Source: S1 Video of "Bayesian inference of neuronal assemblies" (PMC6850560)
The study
The authors develop a statistical method for sorting neurons into groups (assemblies) from recordings of their activity, and apply it to the optic tectum of larval zebrafish and to mouse brain recordings.

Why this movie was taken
It is an example of the raw zebrafish imaging data. A 7-day-old larva, Tg(elavl3:H2B-GCaMP6s) in a casper (low-pigment) background, is immobilised in agarose, dorsal side up, in total darkness with no visual stimulus. Nearly all neurons carry a calcium indicator in the nucleus (greyscale, brighter when calcium rises). Two-photon imaging covers both tectal hemispheres in 5 planes 15 µm apart, at 4.8 volumes per second; full recordings last 1 h. The five panels (three above, two below; sixth position empty) should be the five planes; their depth order and the orientation are not marked. About 0.9 µm per pixel if shown at acquisition size. No clock is printed; the file has 1001 frames but only about 334 distinct ones, so many repeat and playback timing is uncertain.

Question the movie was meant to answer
What calcium activity, if any, do tectal cells show in darkness, and how is it distributed over space, planes and time?

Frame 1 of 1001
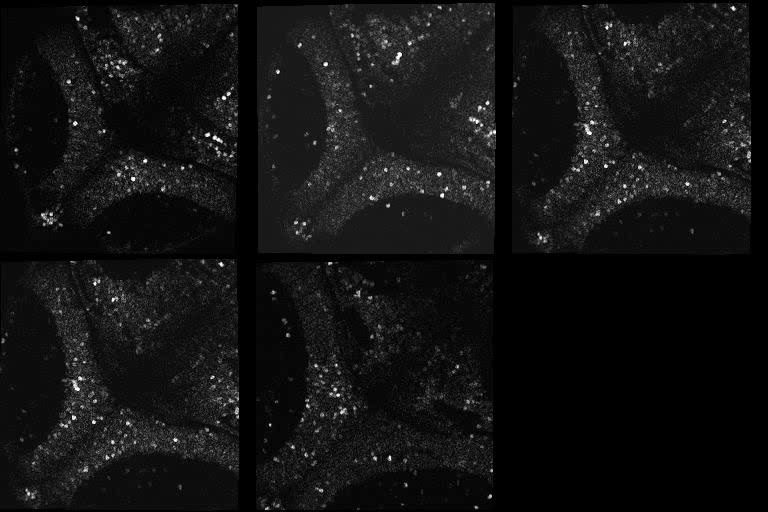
The optic tectum, the larva's main visual centre, is probably idling in the dark, with most neurons quiet and a sparse minority at raised calcium. Its two hemispheres appear as curved bands of packed nuclei, the periventricular layers, converging toward one corner. Each borders a dark oval of neuropil, where dendrites meet retinal and other axons; it looks empty because the H2B-tagged indicator stays in nuclei. The few isolated nuclei within it are probably superficial interneurons. The nuclei filling the wedge where the bands diverge are probably cerebellar or hindbrain, which would put the tight cluster at the opposite corner near the anterior midline.

Normally retinal axons map visual space onto the neuropil, and periventricular neurons turn that input into signals for orienting and prey capture. Recurrent tectal connections and input from other brain areas can also make neurons fire without light: spatially compact assemblies persist after the retina is removed (PMC6021757). With vision removed, this recording tests for such internally generated activity.

Scattered bright nuclei stand among many dim ones in every plane, with no whole band lit. The third and fourth panels carry the same image, so the movie samples four depths rather than five. Nuclear GCaMP6s fades over seconds, so brightness may reflect recent firing, but one frame cannot separate this from high indicator expression.

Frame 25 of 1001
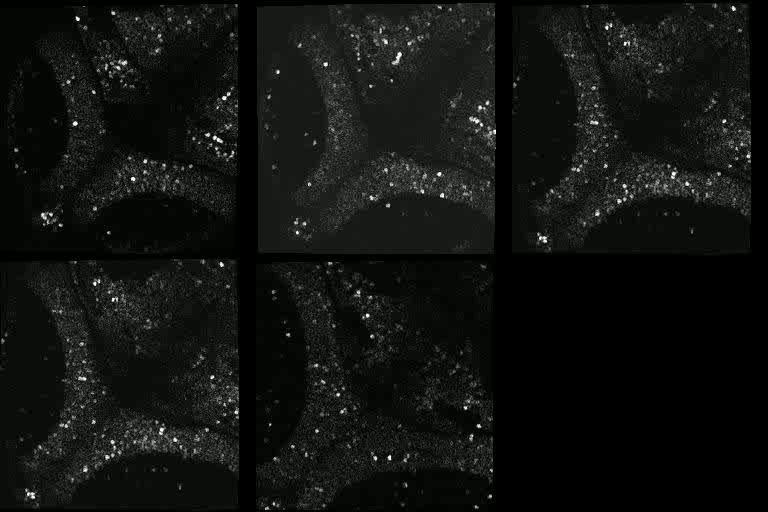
A group of periventricular neurons in one tectal hemisphere has just become active together in the dark. Between frames 21 and 25, many nuclei in the middle stretch of the band brighten at once, most clearly in the third plane (the one shown in both the third and fourth panels) and more weakly in the first two. The fifth panel shows little change there, and the opposite hemisphere has no matching rise. Steady nuclei keep their positions, which argues against tissue movement. The burst is therefore local in the tectal map and centred on one depth with weaker spread to its neighbours, as expected of a compact assembly. Recurrent excitation among neighbours probably recruits it, though shared input from elsewhere could do the same.

In the other hemisphere, a cluster that began bright in the third plane and the fifth panel fades gradually, probably as calcium from an earlier event clears and the indicator unbinds. By contrast, the tight anterior cluster and many wedge nuclei barely change, so their brightness probably reflects high expression or sustained calcium rather than a discrete burst.

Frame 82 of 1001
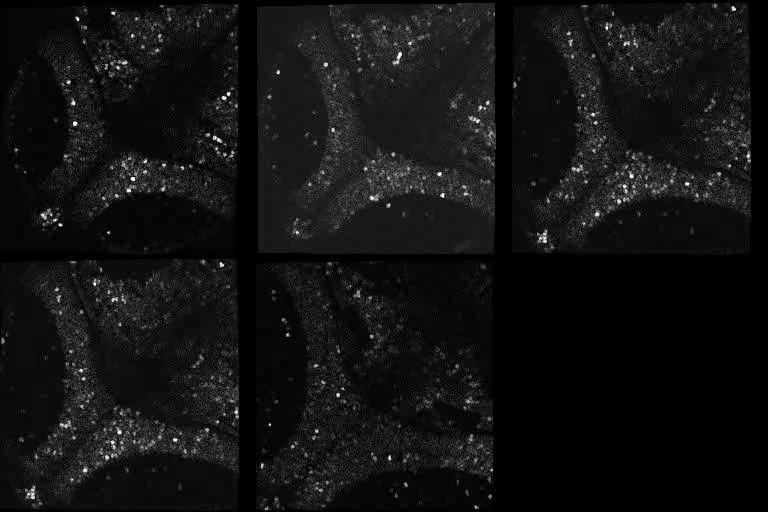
The tectum keeps producing local bursts in the dark, each recruiting a different group of periventricular neurons. The frame 25 group fades by frame 35. By frame 44 a larger group lights up in the same hemisphere, nearer the presumed anterior end, mainly in the third plane, and by frame 49 the middle stretch of that band has joined it. Around frame 53, as these dim, the opposite hemisphere activates along the stretch near where the bands meet, in the first three planes. Both are quieter by frame 73. By frame 82 neurons at the crest of the first hemisphere's band, beside the wedge, have risen together in the first three planes, and the posterior end of that band is just starting to brighten in the fifth panel.

The burst sites mostly jump rather than spread as a continuous front, which suits separate assemblies better than a travelling wave. Local excitation probably ignites each group, with inhibition or fatigue ending it, though spikes may stop well before nuclear calcium clears. The switch between hemispheres could reflect intertectal connections or shared input, but one sequence cannot show coupling. The wedge changes little.

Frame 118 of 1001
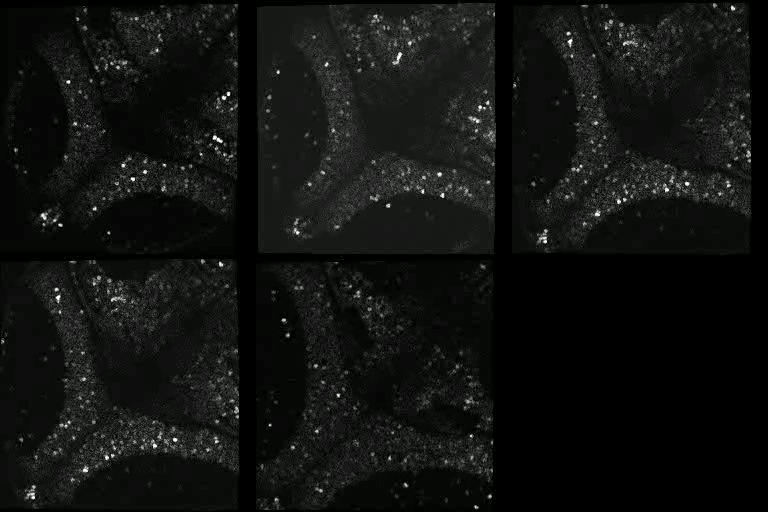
The burst site has moved to the presumed posterior end of the same hemisphere, where a compact group of periventricular neurons lights up in the fifth panel. These nuclei are slightly raised at frame 82, bright by frame 88, still strong at frame 94, and fade gradually to near background by frame 118. The quick rise probably reflects near-synchronous firing, and the slow tail reflects nuclear calcium clearing and GCaMP6s releasing it.

In this hemisphere that plane had changed little during the earlier bursts, so its quiet did not mean unresponsive cells. The third plane brightens more weakly toward the same end, so this assembly probably spans two depths while staying compact along the band. If the orientation is right, these neurons would normally represent space toward the fish's rear.

The crest group dims meanwhile, and from about frame 100 the middle stretch between the two sites brightens in the third plane, peaking near frame 109. The crest and posterior end fired first and the stretch between them last, the reverse of what a wave travelling along the band would do. The opposite hemisphere shows no matching burst, so none of these needs both sides to fire together.

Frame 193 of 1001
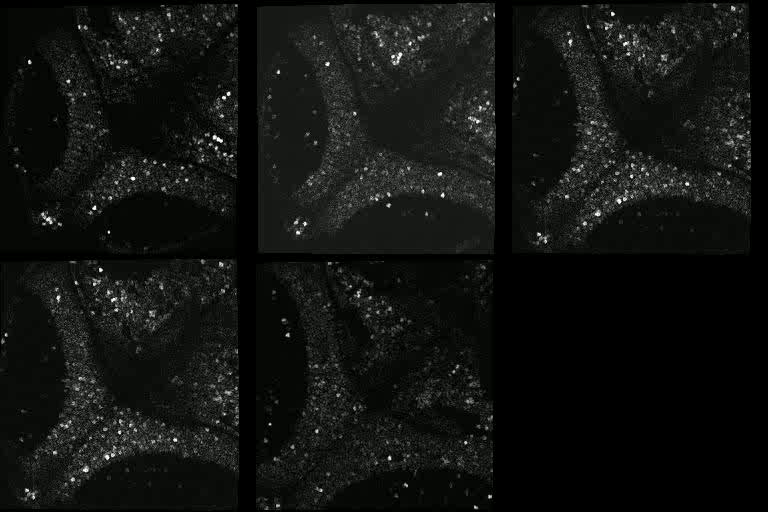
The presumed cerebellum and hindbrain fire a broad event on both sides, and the tectum later produces two more responses of its own. Around frames 127 to 131, wedge neurons beside both hemispheres brighten together, most strongly in the third plane, and fade by about frame 155. So sudden a rise on both sides suits a shared drive better than a tectal assembly. In other larvae, spontaneous fictive swimming goes with activity across the hindbrain and, more weakly, the cerebellum (PMC4841782), so an attempted swim is one guess; behaviour is not shown here.

At frame 159 a compact group of periventricular neurons lights up at the presumed anterior end of the first hemisphere in the third plane, with a weaker rise along the opposite band. By frame 193 activity is more diffuse: neurons of both hemispheres rise near where their bands meet, in the third plane, and the first hemisphere's crest joins in the first two. Wedge neurons beside the opposite hemisphere rise only weakly this time, and those on the other side hardly at all, so the frame 193 rise is mainly tectal.

This revises the frame 25 reading: many wedge cells do change their activity, whereas the anterior cluster remains steady.

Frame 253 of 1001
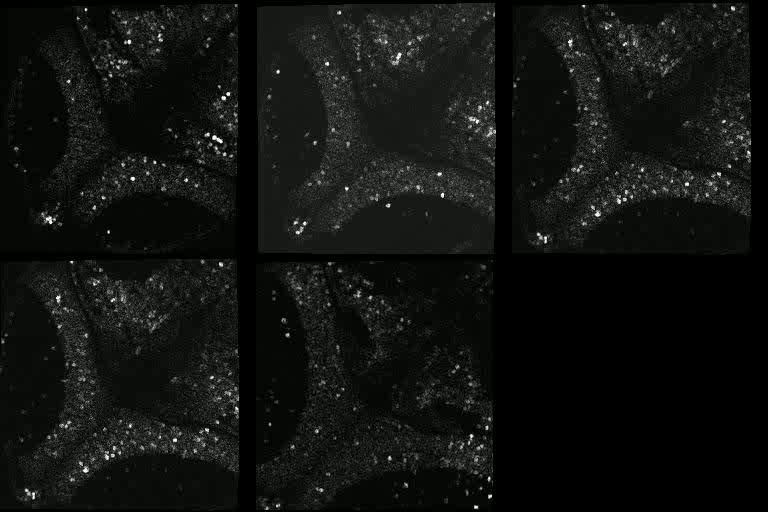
The tectum fires its strongest burst so far, the wedge follows with a second broad event, and the tectum then returns to a posterior site it has used before. The diffuse rise where the bands meet subsides after frame 193. By frame 221, periventricular neurons between the presumed anterior end and the crest of the first hemisphere are bright together, most strongly in the third plane, and by about frame 229 the adjoining stretch of band joins. The opposite hemisphere shows no comparable burst. As this fades, wedge neurons on both sides brighten near frame 245 and then decline.

By frame 253, the posterior end of the first hemisphere is bright again in the fifth panel, where the frame 88 burst appeared, and the opposite posterior end brightens more weakly there.

These are returns of largely the same neurons: most of the clearly active nuclei of the frame 44 group fire again at frame 221, and those active posteriorly at frame 253 were all active at frame 88. That is what assemblies held together by stable connections would do. The near-simultaneous posterior activity on both sides may mean they share input this time.

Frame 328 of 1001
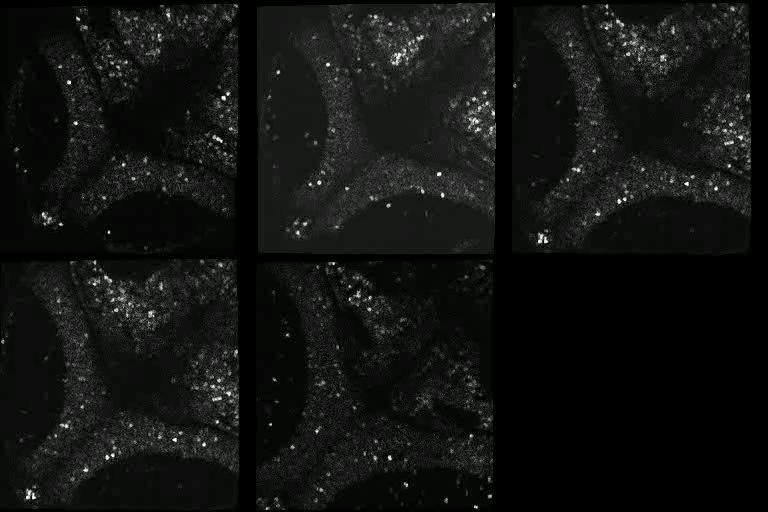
The presumed cerebellum and hindbrain fire a third broad event, this time with the tectum largely left out. Tectal activity winds down first. The posterior group in the fifth panel fades by frame 278, and a modest rise at the first hemisphere's crest in the first three planes near frame 265 also subsides, leaving scattered bright nuclei. Then, between frames 315 and 328, many wedge neurons on both sides brighten together, most clearly in the second and third planes and, beside the opposite hemisphere, in the fifth panel, while both periventricular bands stay quiet or dim slightly.

The abrupt two-sided onset suggests a common drive, perhaps mossy-fibre input to cerebellar granule cells around an attempted swim, though cell type and behaviour are not shown. Many of the wedge nuclei that respond also responded near frames 129 and 245, so the same circuit is probably being recruited again. Tectal landmarks hold steady to within a pixel, so a shift in the tissue does not account for the rise. The wedge can therefore be driven strongly without a tectal burst, just as the tectum bursts without the wedge.

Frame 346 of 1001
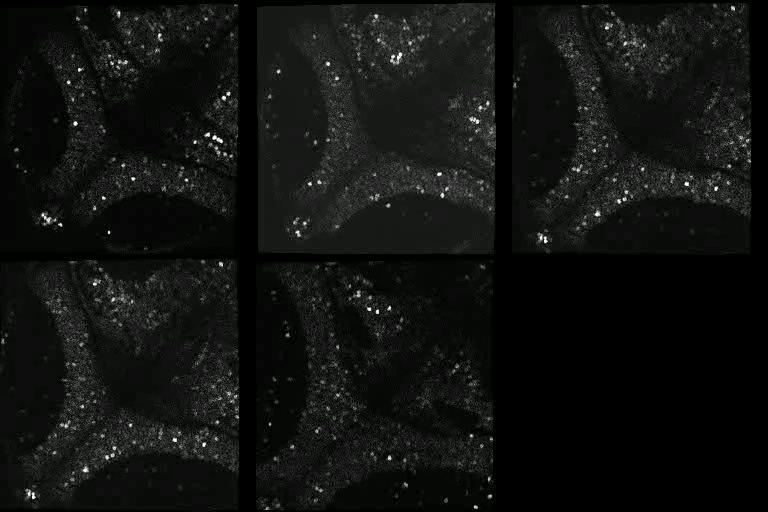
The broad cerebellar and hindbrain event is dying away, and the system drops back to sparse activity. Wedge neurons on both sides dim together, to about half by frame 340 and further by frame 346, leaving a few bright nuclei among many faint ones. This shared, gradual decline after an abrupt rise is what a brief common drive would leave behind: firing probably stopped earlier, while nuclear calcium and GCaMP6s lag.

Not all wedge cells follow. A short row of nuclei in the first plane brightens from about frame 334, and a few in the fifth panel from about frame 340, as their neighbours fade. These cells probably received later or separate input, or were released from inhibition, though a small depth shift could reveal some of them.

The tectal bands respond only modestly. The first hemisphere's posterior stretch rises a little near frame 340, mainly in the third plane, and the opposite band's middle stretch rises diffusely in the fifth panel by frame 346. Neither becomes a strong compact burst, so the wedge event has not triggered one so far.

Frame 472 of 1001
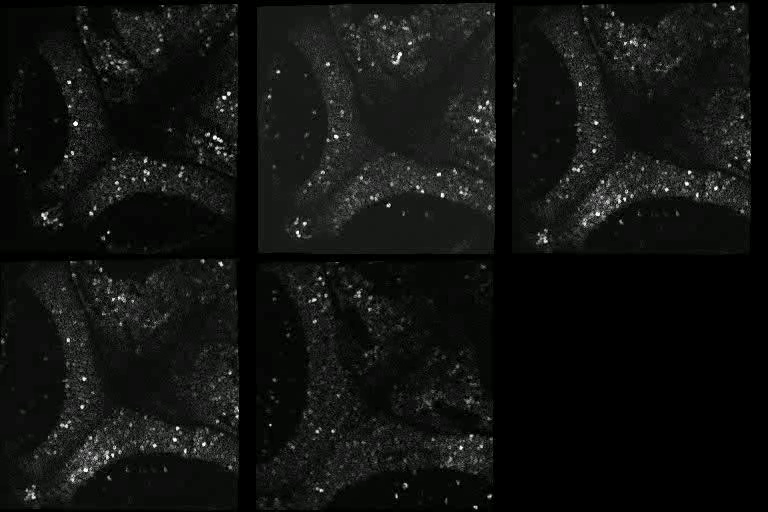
The tectum shifts from a run of posterior bursts to a strong burst at both ends of the first hemisphere. Early in the interval, compact posterior groups take turns in the fifth panel: the opposite hemisphere near frame 377, the first hemisphere near frame 401, then the opposite again near frames 419 and 439. The opposite band's middle stretch also rises around frame 427 in the third plane. Because the sides alternate, no fixed order from one hemisphere to the other is evident, and either a shared slow drive or independent ignition could produce it.

After a short lull, between frames 463 and 472, periventricular neurons at the first hemisphere's presumed anterior end light up together in the third plane, and its posterior end brightens at the same moment in the fifth panel. The anterior site lies closest to the frame 159 burst. It overlaps the frame 44 and 221 groups only partly, so this is probably a neighbouring assembly. The wedge has stayed quiet, making triggering by its last event unlikely.

Two isolated neuropil nuclei beside the band also brighten, one of them from about frame 463, before the burst. They are probably superficial interneurons, many of which are GABAergic in other work (PMC3650670).

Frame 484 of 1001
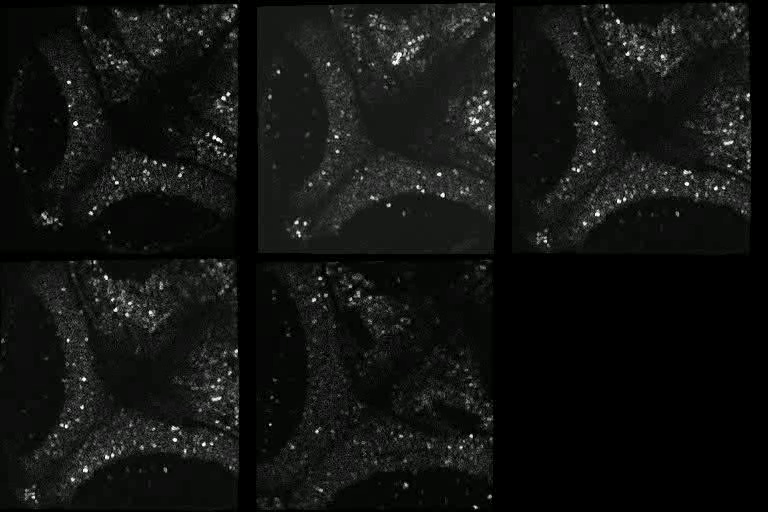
The presumed cerebellum and hindbrain fire a fourth broad event just as the tectal burst dies away. The first hemisphere's anterior group in the third plane peaks near frame 473 and dims, and its posterior group in the fifth panel becomes fully bright by frame 476 before fading. Wedge neurons are still quiet at frame 480, but by frame 484 many on both sides have brightened together, clearly in the second and third planes and weakly in the others. Neither tectal band joins in.

So fast and two-sided an onset again points to a common drive, and many of the same wedge nuclei respond as at frame 328, which suggests one circuit that can fire without recruiting the tectum. Tectal landmark nuclei stay in place to within a pixel, so movement is not what makes the wedge brighten, although a very small twitch cannot be excluded. The tectal burst came first this time, but tectal bursts are frequent and the frame 328 event had no such lead-in, so it need not be the trigger.

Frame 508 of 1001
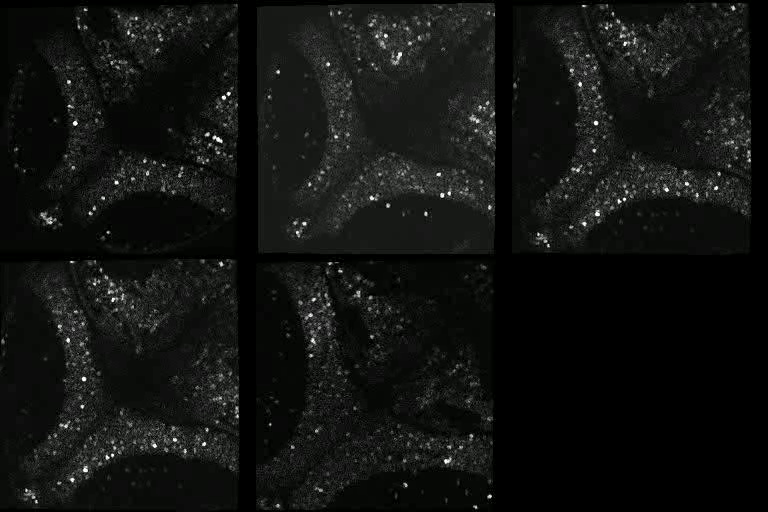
The tectum takes over again as the wedge event dies away, with activity appearing first in one hemisphere and then in the other. Wedge neurons dim on both sides from about frame 488. As they fade, periventricular neurons in the middle to posterior stretch of the first hemisphere brighten in the third plane, strongest near frame 499, and a compact posterior group fires in the fifth panel near frame 497. Most of its active nuclei had also fired near frame 475, so this assembly ignites twice in quick succession. By frame 508 both are dimming, while the opposite hemisphere's posterior end has abruptly lit up in the fifth panel, with a weaker rise along its band in the third plane.

Both posterior ends would normally represent the rear visual field, on opposite sides of the fish. Their succession could reflect a shared input arriving with different delays, intertectal signalling or chance. Earlier, near frames 377 to 401, the opposite side led instead. Known intertectal neurons are inhibitory (PMC6884480), so a simple excitatory handover is not the obvious explanation. Tectal firing might also follow the wedge event, but the frame 328 event had no comparably strong sequel.

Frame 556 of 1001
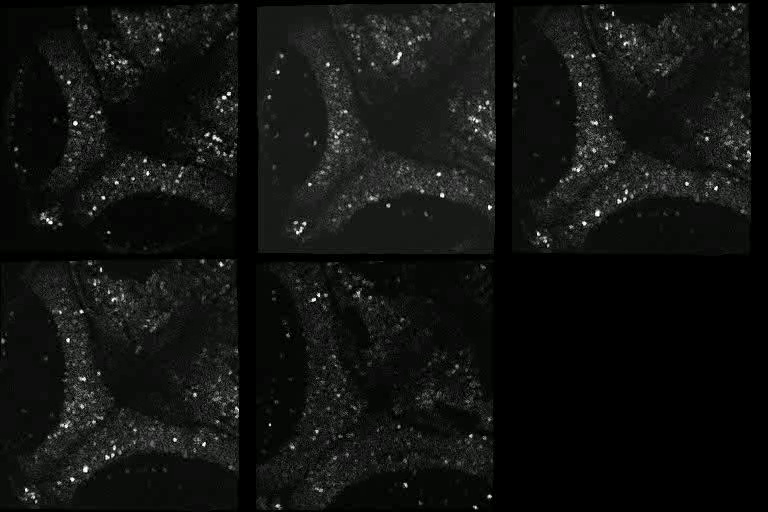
The opposite hemisphere now holds most of the tectal activity, with several of its sites firing in turn. Its posterior group in the fifth panel grows to include the very end of the band by frame 516 and is mostly faded by about frame 540. Around frame 525, neurons along a long posterior to middle stretch of the same band brighten strongly in the first three planes, fall to about half by frame 531 and are gone by about frame 548. At frame 532 a compact group fires at this hemisphere's presumed anterior end in the fifth panel. The order, posterior then middle then anterior over about 25 frames, is the closest thing yet to activity sweeping along a band. But the steps are abrupt and change depth, so assemblies recruited in sequence fit as well as a wave.

By frame 556 a new group has lit up beside where the bands meet, in the first three planes. It occupies the place of the frame 53 burst, but its active nuclei match that burst only weakly, so overlapping assemblies probably share this site. The first hemisphere shows only a brief, weak rise near frame 548 and the wedge no broad event, so neither appears needed for this ignition.

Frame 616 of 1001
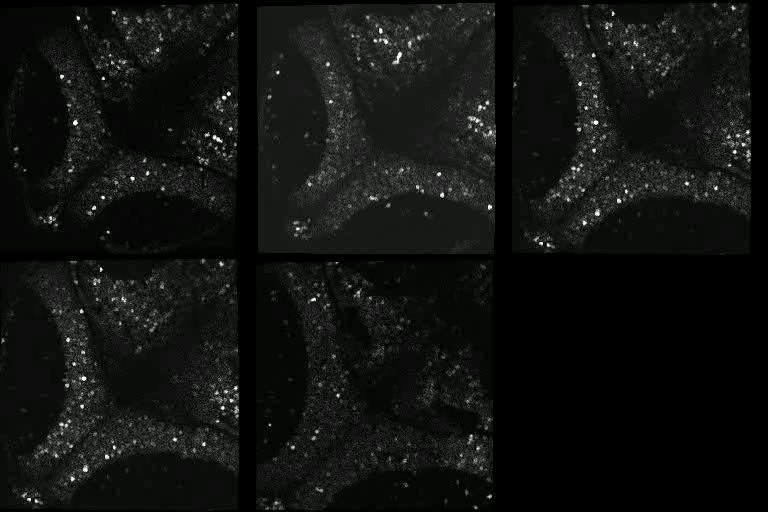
The presumed cerebellum and hindbrain fire a fifth, smaller broad event, and the tectum then moves its activity to new sites in both hemispheres. The opposite hemisphere's group beside where the bands meet dims after frame 556 and is largely gone by about frame 576. As it fades, wedge neurons on both sides brighten near frame 566 and most fall back by frame 576. Around frame 586 periventricular neurons in the first hemisphere's middle stretch rise modestly in the third plane.

From about frame 600 the opposite hemisphere fires toward its presumed anterior end, first modestly in the first three planes and then as a compact burst in the third by frame 613. By frame 616 the first hemisphere's posterior end has brightened in the fifth panel. Its clearly active nuclei all belong to the frame 88 group, so part of that assembly has returned, while the anterior burst beside it shows that the two sides can be active together without being matched.

A wedge group beside the first hemisphere stays bright in the third plane, which could mean sustained firing. However, the previously steady anterior cluster dims in the first plane between about frames 556 and 580 while more of it shows in the fifth panel, so the brain has probably shifted slightly in depth, bringing different nuclei into focus.

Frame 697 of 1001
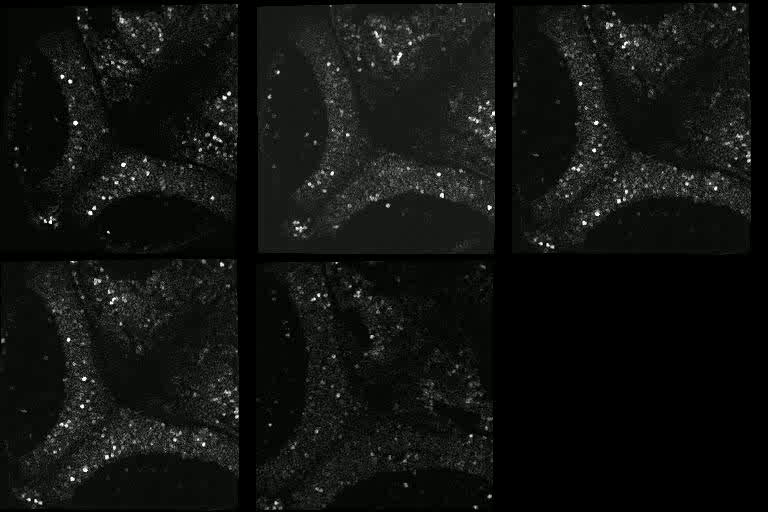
The tectum passes activity through several compact groups, mostly in the opposite hemisphere. The first hemisphere's posterior neurons in the fifth panel fade as the opposite posterior group lights up there near frame 627 and then dims by about frame 657. This repeats the order seen near frame 508, but the sides fired in the reverse order near frames 377 to 401, so no fixed direction of handover is established; shared input with variable delay or chance would also do.

A smaller burst follows at the first hemisphere's presumed anterior end near frame 663 in the third plane. At frame 677 a strong compact group fires at the opposite hemisphere's anterior end in the fifth panel, recruiting nearly all the nuclei that were active there at frame 532. So close a match is good evidence for a stable assembly. The posterior stretch of the same band follows by frame 685, then the stretch near where the bands meet at frame 693. By frame 697 the first hemisphere's crest is igniting in the first two planes.

No broad two-sided wedge event accompanies these bursts. Wedge neurons beside the first hemisphere alone brighten around frames 637 to 645, mainly in the first and third planes, then dim, which suggests local or one-sided input.

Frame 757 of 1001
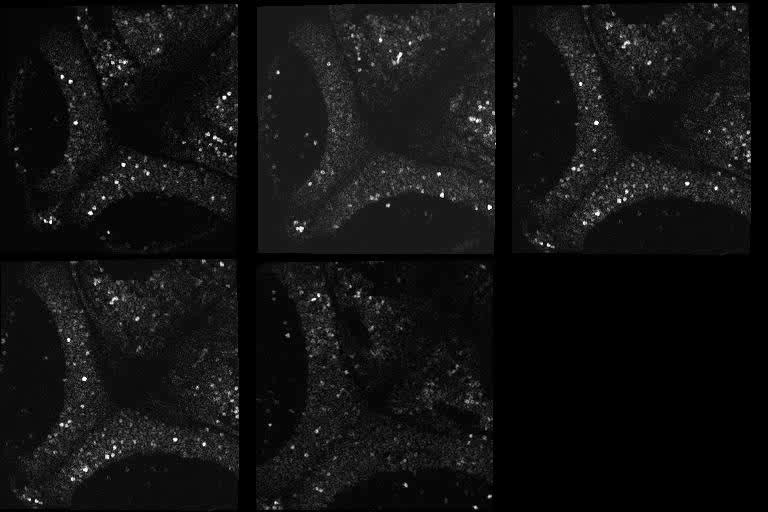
Both hemispheres burst close together, and activity then moves through smaller groups. The first hemisphere's crest, just igniting at frame 697, peaks by frame 700 in the first two planes, more weakly in the third. By frame 705 the opposite hemisphere's posterior-to-middle stretch is bright in the third plane and the fifth panel, close to the frame 685 site. In the third plane many of the same nuclei return; in the fifth panel mostly different ones do, so the second discharge probably draws on a neighbouring assembly as well as a re-excited one. Both bursts are dim by frame 717.

At frame 723 a compact group fires in the opposite hemisphere between where the bands meet and its presumed anterior end, in the third plane, with weaker activity in the first two. Near frame 739 the first hemisphere's anterior end brightens briefly in the fifth panel. By frame 757 a small group is raised toward that end in the third plane, and the opposite posterior end has lit up in the fifth panel, recruiting many of the nuclei active there around frame 510.

The wedge shows no broad event throughout, so the tectum again keeps firing without an evident wedge trigger.

